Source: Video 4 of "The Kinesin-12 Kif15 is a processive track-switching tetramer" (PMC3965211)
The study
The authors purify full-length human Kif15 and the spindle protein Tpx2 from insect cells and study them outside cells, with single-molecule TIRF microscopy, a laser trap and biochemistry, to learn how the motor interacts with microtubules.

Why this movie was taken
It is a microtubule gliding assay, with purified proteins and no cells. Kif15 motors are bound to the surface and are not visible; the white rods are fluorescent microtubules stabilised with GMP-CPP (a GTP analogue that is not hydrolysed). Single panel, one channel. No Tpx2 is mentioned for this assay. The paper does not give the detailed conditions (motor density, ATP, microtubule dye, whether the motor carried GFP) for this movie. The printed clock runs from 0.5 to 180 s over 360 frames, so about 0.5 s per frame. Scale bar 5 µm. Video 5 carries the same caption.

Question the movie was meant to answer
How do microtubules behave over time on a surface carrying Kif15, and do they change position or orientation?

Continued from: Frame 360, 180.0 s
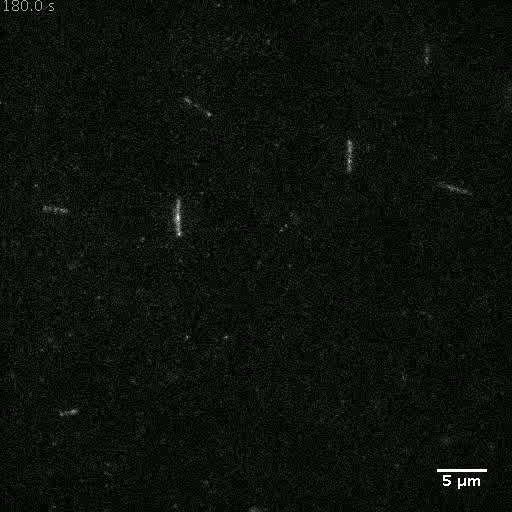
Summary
Surface-held Kif15, invisible here, presumably binds microtubules at isolated points. Kif15 steps toward plus ends in other work, so anchored motors could push filaments minus end first. GMP-CPP prevents depolymerisation, so apparent shortening means tilting. Eight filaments start flat at varied angles, and a ninth starts as a spot that comes down by 4.5 s. By 12.5 s several swivel or lift about one contact. Between 15 and 17.5 s two slide through such a pivot, and the upper left-hand one reverses repeatedly: about 2.2 µm one way by 51 s, then roughly 2 µm back by 56 s, and 2 µm within 2 s near 175 s. Slower slides, about 0.15–0.3 µm/s, appear in others, including the uppermost at 60–64 s. A long visitor stays from about 55 s to 91 s, then leaves; most visitors last seconds. For the three filaments that slide most, the mean squared slide grows roughly in step with time, about 0.1 µm² per second, with little net direction. A filament lying still gives under 0.01 µm². This favours diffusion through a weak contact as the main source of sliding, although stepping and competing motors could still contribute.

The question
Microtubules on this surface change both position and orientation. They pivot, tilt up and return, and slide lengthwise, often reversing. The upper left-hand filament ends on the other side of its anchor (0.5 versus 180 s), and the far-right one turns about 65° (41.5 versus 92 s). The right-of-centre filament lies flat, shrinks to a stub and returns at new angles (0.5, 25.5, 41.5 and 180 s). The lower of the left-hand pair keeps its place to within about 0.2 µm until 145 s, so stage drift does not explain this. The movie answers the descriptive question clearly: no filament glides far in one direction. It answers the mechanism only partly: polarity, motor number and ATP dependence are not shown.

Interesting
First, the filament upper left of centre moves along its axis at constant heading: about 1.2 µm in uneven steps from 20 to 37 s, roughly 1 µm back from 84.5 to 95 s, then about 0.5 µm forward by 99 s, and still thereafter. Several weak contacts might permit axial diffusion, or opposed motors might compete. A single motor might also turn round: the caption of another movie in this study describes one Kif15 that moved toward the minus end before heading to the plus end. I am sure of the displacement, not the cause. Polarity-marked filaments with ATP, ADP or no motor would separate these.

Second, several pivots hold for nearly three minutes while their filaments slide or swing. A second, ATP-independent microtubule-binding site has been described for Kif15, and others find it can form tetramers (PMC5405935). Either might keep a filament bound while some heads release. Confidence is low, because small clusters or nonspecific sticking would look similar. Visible motors counted by bleaching, and mutants lacking that site, would test it.

Third, the central pair crosses between 95 and 102 s and separates, but touches again from 152 s and lies together as one brighter rod from 176 s to about 179.5 s. Kif15 might bridge them, but chance overlap between two filaments anchored about 2 µm apart is equally plausible. Two-colour microtubules with labelled Kif15 could show whether motors gather at overlaps.

